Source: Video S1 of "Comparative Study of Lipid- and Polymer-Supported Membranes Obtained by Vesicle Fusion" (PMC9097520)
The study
The authors compare giant vesicles made of phospholipid with giant vesicles made of a block copolymer (PEO14-PBD22), and examine how each interacts with glass and silicone (PDMS) substrates and the properties of any supported membranes obtained. No cells are involved; this is a synthetic system.

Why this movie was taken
It follows polymer giant vesicles, filled with 300 mM sucrose, added to a plasma-oxidized (hydrophilic) PDMS surface in 150 mOsmol buffer, which is hypo-osmotic to the vesicle interior. Single-panel epifluorescence; red is a fluorescent membrane dye, probably the labelled lipid Rh-DPPE (the dye is not stated for this movie). Out-of-focus signal can come from material above the surface. Frame interval 0.3 s; printed clock 00:00 to 05:00 (min:s); scale bar 100 µm. Unsure: a companion movie on baked glass has the same interval and scale bar, so the substrate is inferred from file order.

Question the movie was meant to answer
What do polymer giant vesicles do when they meet the substrate, in what manner and over what time, and what is left on the surface?

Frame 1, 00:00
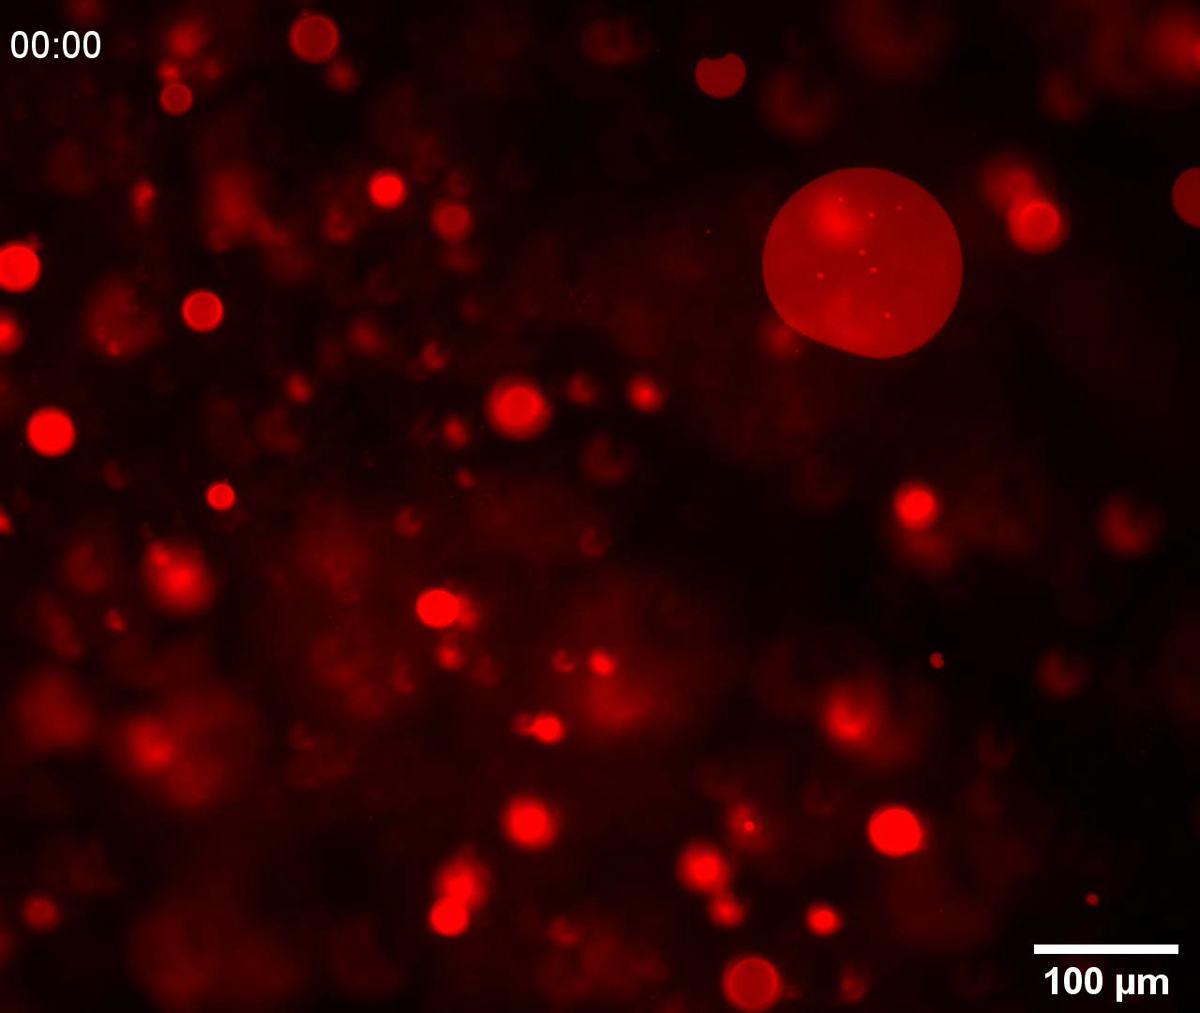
This is a minimal synthetic membrane system: giant vesicles whose walls are self-assembled PEO14-PBD22, with a hydrophobic polybutadiene core faced on both sides by hydrated PEO brushes. The membrane dye, probably Rh-DPPE, reports where that membrane is. The sucrose inside should make the vesicles sink, and the 150 mOsmol buffer should draw water in and tense their membranes. Adhesion to the hydrophilic PDMS would add tension, and if a pore opens and grows, the vesicle should empty and flatten into a supported patch. The experiment asks whether, how and how fast this happens.

The population is already mixed at clock zero. Many vesicles are still well above the surface, seen as out-of-focus hazes, while sharp, bright discs roughly 20–40 µm wide, some with a brighter rim, are probably intact vesicles at or just above the PDMS; one frame cannot say which of them adhere. A smooth, dimmer, sharp-edged sheet about 140 µm across is probably a patch from a vesicle that ruptured before recording began; its area would match a sphere at least 70 µm wide. Its few bright dots may be trapped small vesicles or membrane aggregates. The small notched disc is probably another patch, its indentation perhaps a trace of how it opened. One frame cannot exclude broad adhesion zones of intact vesicles.

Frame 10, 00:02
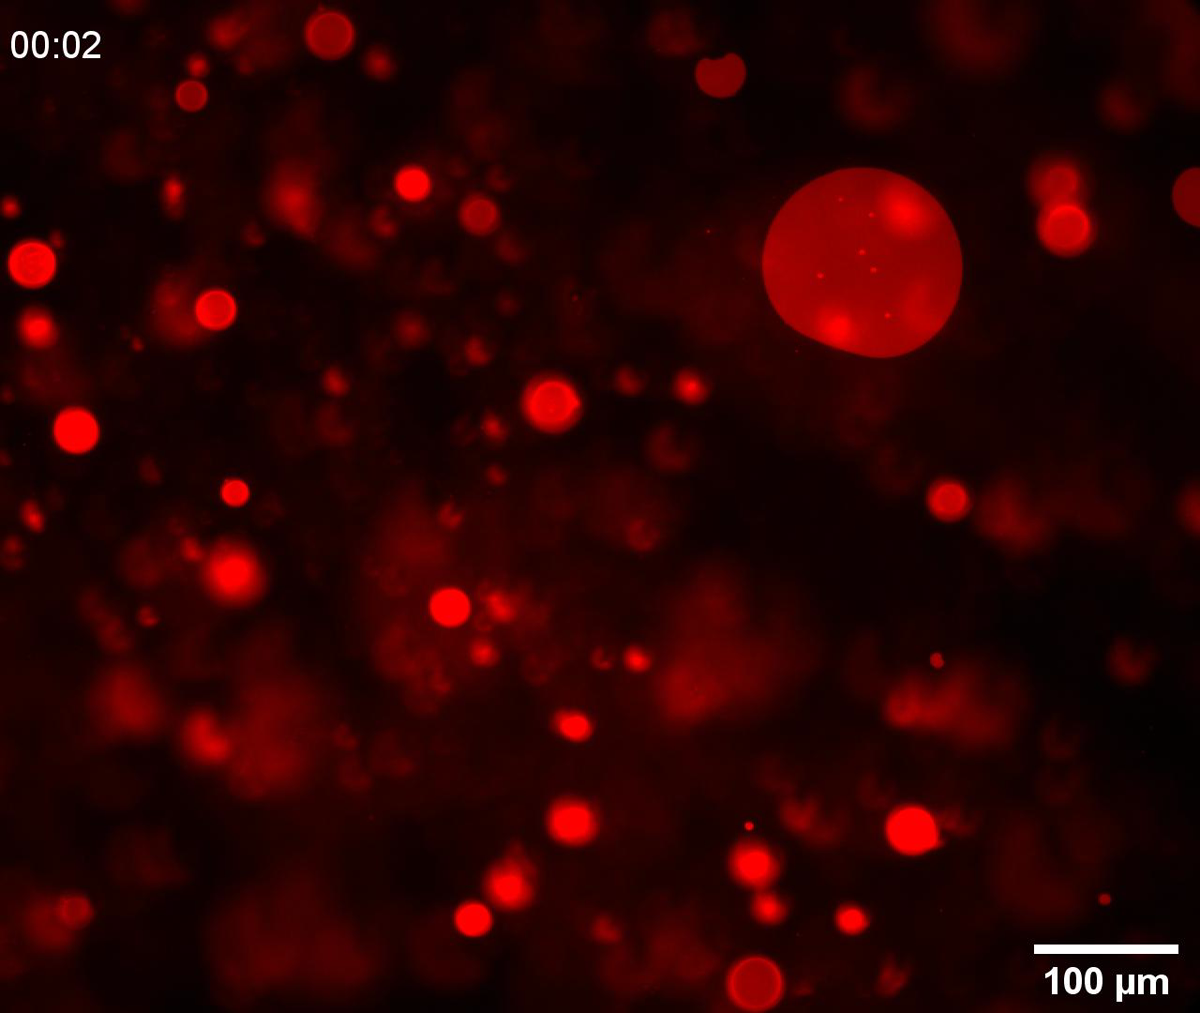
Nothing ruptures or spreads in these two seconds; instead, flow across the PDMS separates bound membrane from free vesicles. The large sheet, its embedded dots and the notched disc hold position and outline, which strengthens the reading that they are substrate-supported patches formed before recording. The moving glow over the large sheet comes from vesicles passing above it.

Most other vesicles travel the same way, but not equally fast: blurred ones shift about 40 µm, while many sharp ones shift roughly 10–20 µm. This gradient fits shear flow, probably left over from adding the sample, with liquid slowed near the wall. Most of the sharp discs are therefore intact vesicles gliding near the surface, not yet attached to it. One disc at the lower edge moves only about 2 µm, so it may be very close to the PDMS or beginning to adhere. Nearness alone evidently does not cause immediate rupture.

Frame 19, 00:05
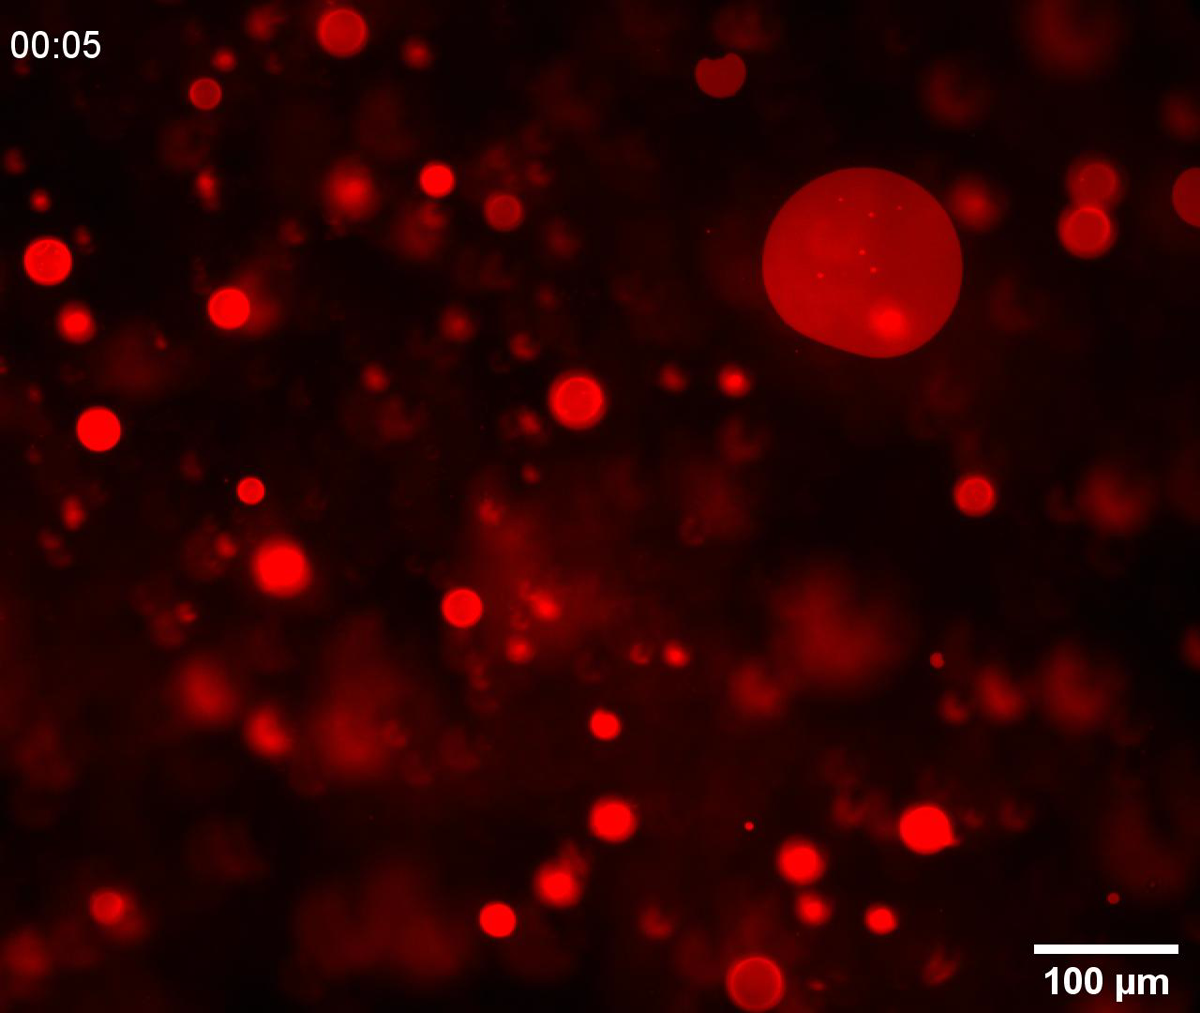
The vesicles are still being delivered to the PDMS rather than transformed by it: none ruptures or spreads. Several free vesicles sharpen as they drift, including some that now show a clear rim, so they are probably sinking into the focal plane under their sucrose load. Sharp vesicles travel about 8–18 µm in this interval, while some blurred ones move roughly 40–80 µm, supporting the wall-slowed flow described earlier.

The disc at the lower edge, which crept before, has now stopped while its neighbours glide on. It has probably just been captured by the PDMS, yet its size and bright rim persist, so it seems to adhere as an intact vesicle without bursting within seconds. A slow-to-fail polymer membrane or weak attachment through hydrated PEO could explain this delay. The large sheet, notched disc and dim disc at the right edge also remain fixed, and the sheet's dots keep their places, as expected for substrate-bound membrane.

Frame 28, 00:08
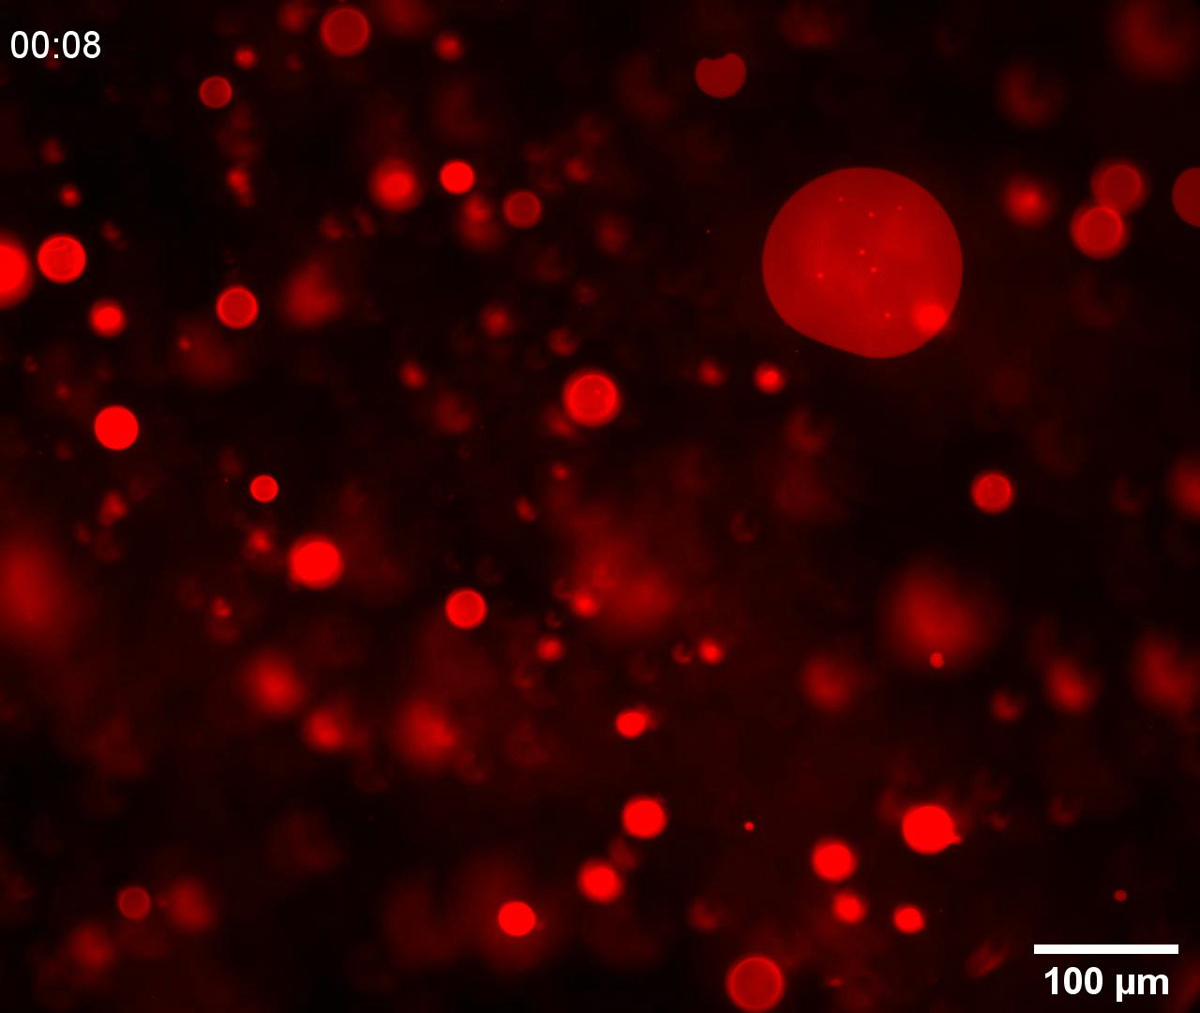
More polymer vesicles now seem to be settling onto the PDMS, and the surface holds them without breaking them. One near the middle of the field and one at the top edge each creep about 2–3 µm and then stop within the first second or two, while neighbours glide 10 µm or more and blurred vesicles travel up to about 65 µm. As they stop, their rims sharpen and their interiors dim, as expected if each sinks into focus with its lower face near the substrate. Their widths barely change, so there is no sign of spreading or emptying.

The vesicle captured earlier at the lower edge remains intact after about three more seconds. Arrest and rupture are therefore separate steps, and the second is slower, probably because adhesion or osmotic tension must build before a pore opens. Shallow adhesion zones may already be forming, but this view cannot show them. The large sheet keeps its edge and dots as a vesicle passes over it without merging.

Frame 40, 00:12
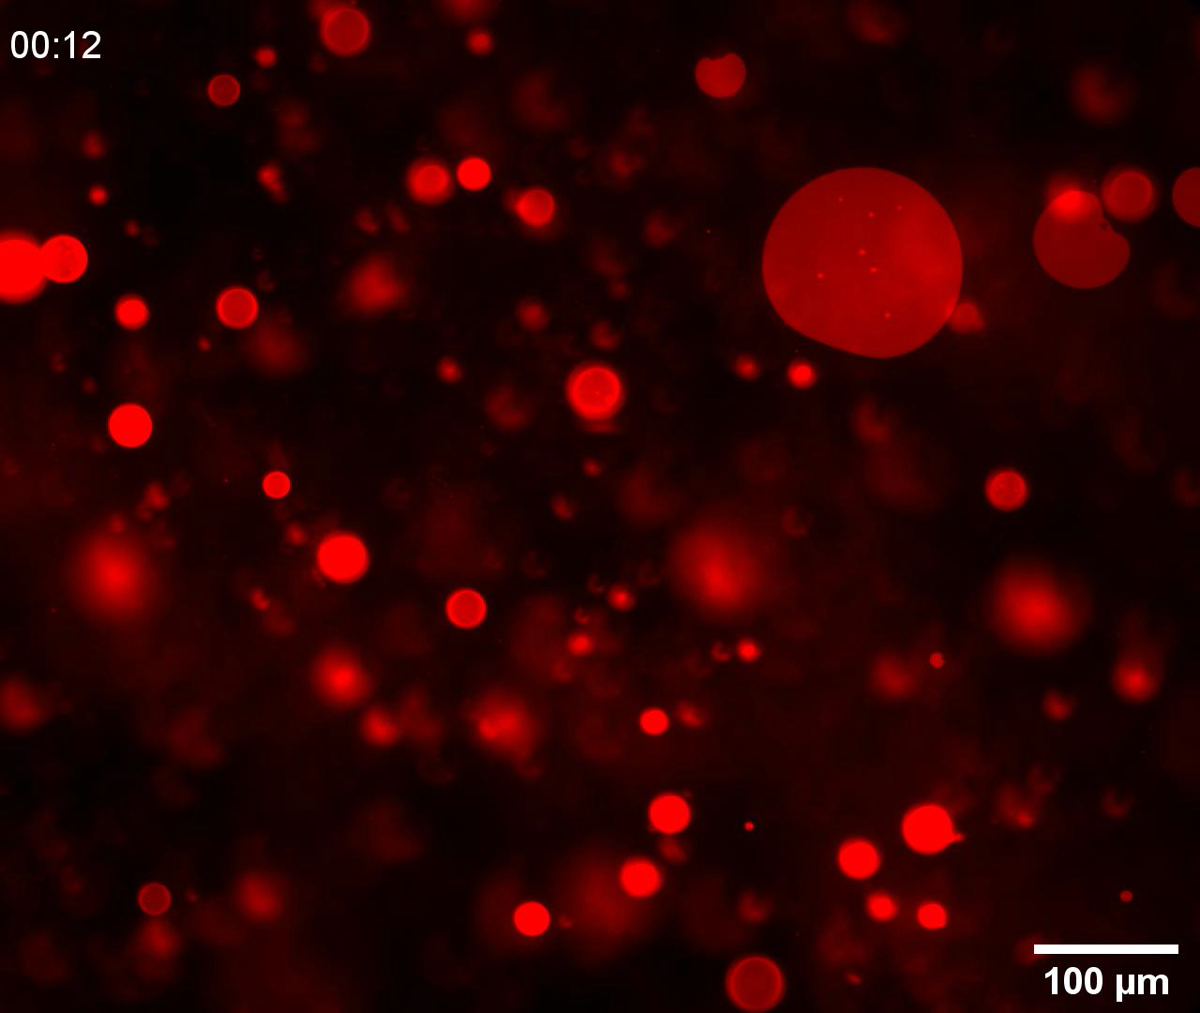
The polymer vesicles now complete the step that had been missing: one of the right-hand pair bursts and spreads on the PDMS. It keeps its place and its rounded, bright form, about 35–40 µm across, for over two seconds. Then, in under a second, it is replaced by a flat, dimmer, sharp-edged patch nearly 70 µm wide. That area is roughly 70% of what a sphere of this apparent size would supply if unrolled into one membrane layer, and well above what a flattened double layer would give, so most of the membrane probably stayed on the surface as a single layer.

The patch is notched toward the neighbouring vesicle and extends mainly away from it. Probably a pore opened off-centre on that side and the membrane unrolled away from it, driven by adhesion and osmotic tension; the opening itself is not resolved. This supports the earlier reading of the small notched disc as a rupture scar. The neighbour keeps gliding slowly, several micrometres in the interval, and stays whole. Vesicles arrested earlier also remain whole, so waiting times vary while the rupture itself is fast.

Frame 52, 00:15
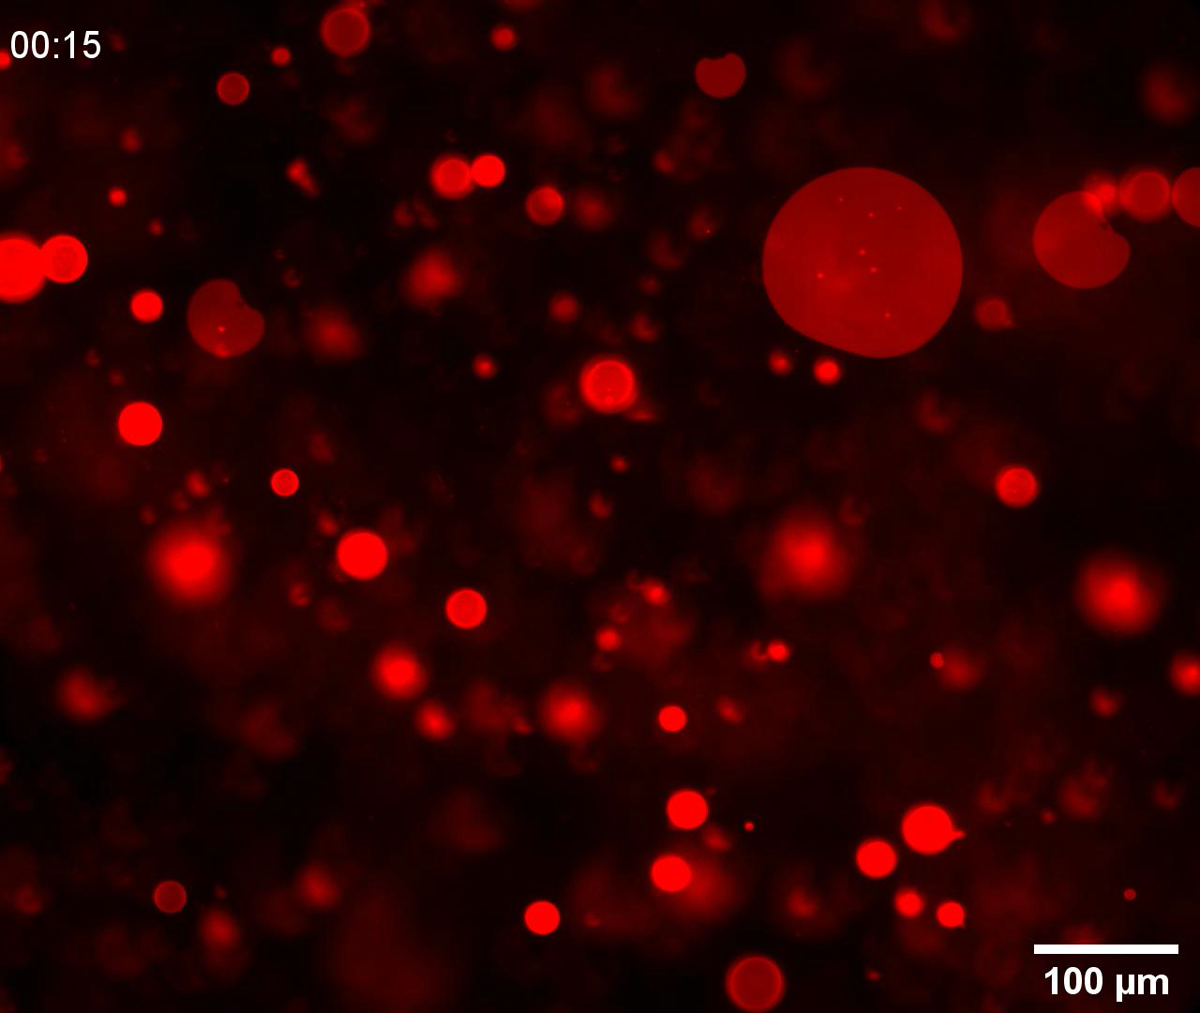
A second vesicle completes the same sequence, so quiet arrest followed by sudden bursting looks like a repeatable route to supported membrane. This one, near the pair at the left edge, has held its place since about 00:08 and shows a dim interior and a clear rim; in under a second it becomes a flat patch. It goes from about 30 µm to 52 µm wide, covering about three-quarters of the area of an unrolled sphere. A single layer that kept most of the membrane fits; the shortfall may be lost membrane, relaxation of a stretched wall, or a vesicle width slightly inflated by defocus.

The notch cuts into the vesicle's old footprint and the patch lies mostly on the opposite side, again suggesting an off-centre pore, probably near the contact edge. In lipid vesicles, rupture there gives similar heart-shaped patches. The first patch keeps its notch, so these edges do not heal or spread noticeably within seconds.

That patch's neighbour still glides, about 10 µm in this interval, and the vesicle at the lower edge, arrested for longer, remains whole.

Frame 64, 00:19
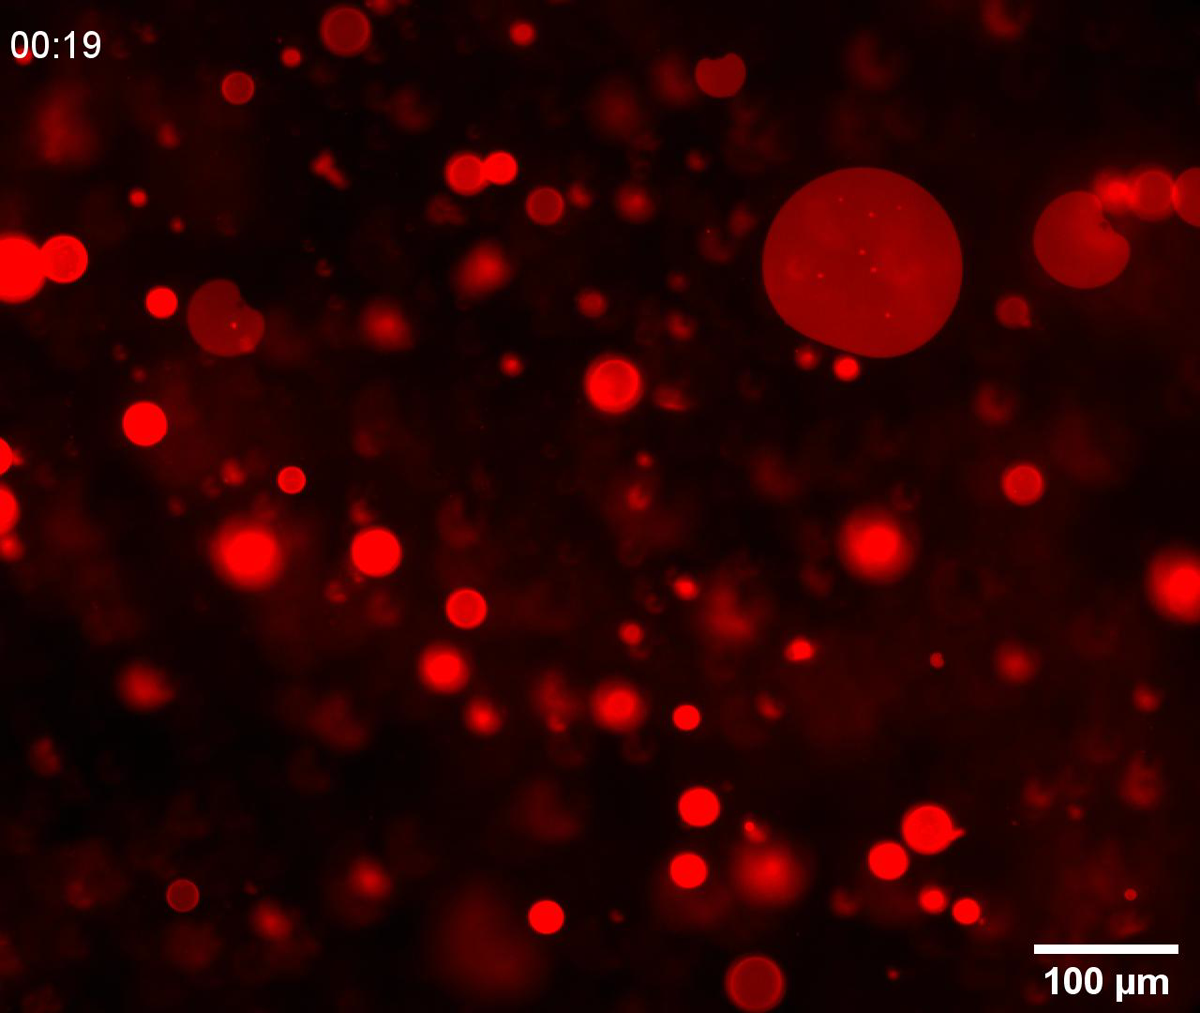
No vesicle ruptures here; the system is back in the slow phase, with adhered vesicles waiting while others glide in. The vesicles captured earlier at the lower edge, mid-field and top edge stay fixed and unspread, the first now for about 14 seconds. Two others burst within seconds of stopping, so failure probably depends on each vesicle's own tension, adhesion or membrane defects as well as time on the PDMS.

Several sharp vesicles now creep only 2–5 µm and others 8–11 µm, while blurred ones move about 40–50 µm. The flow is probably weakening and some vesicles are nearing the wall. A dim, rimmed vesicle at lower left still slides about 8 µm, so that appearance alone does not prove adhesion.

The newer patches keep their notches, with no visible healing. A bright dot crosses the left patch by about 9 µm in the flow direction, so it is probably a small vesicle gliding above it, unlike the large sheet's fixed dots.

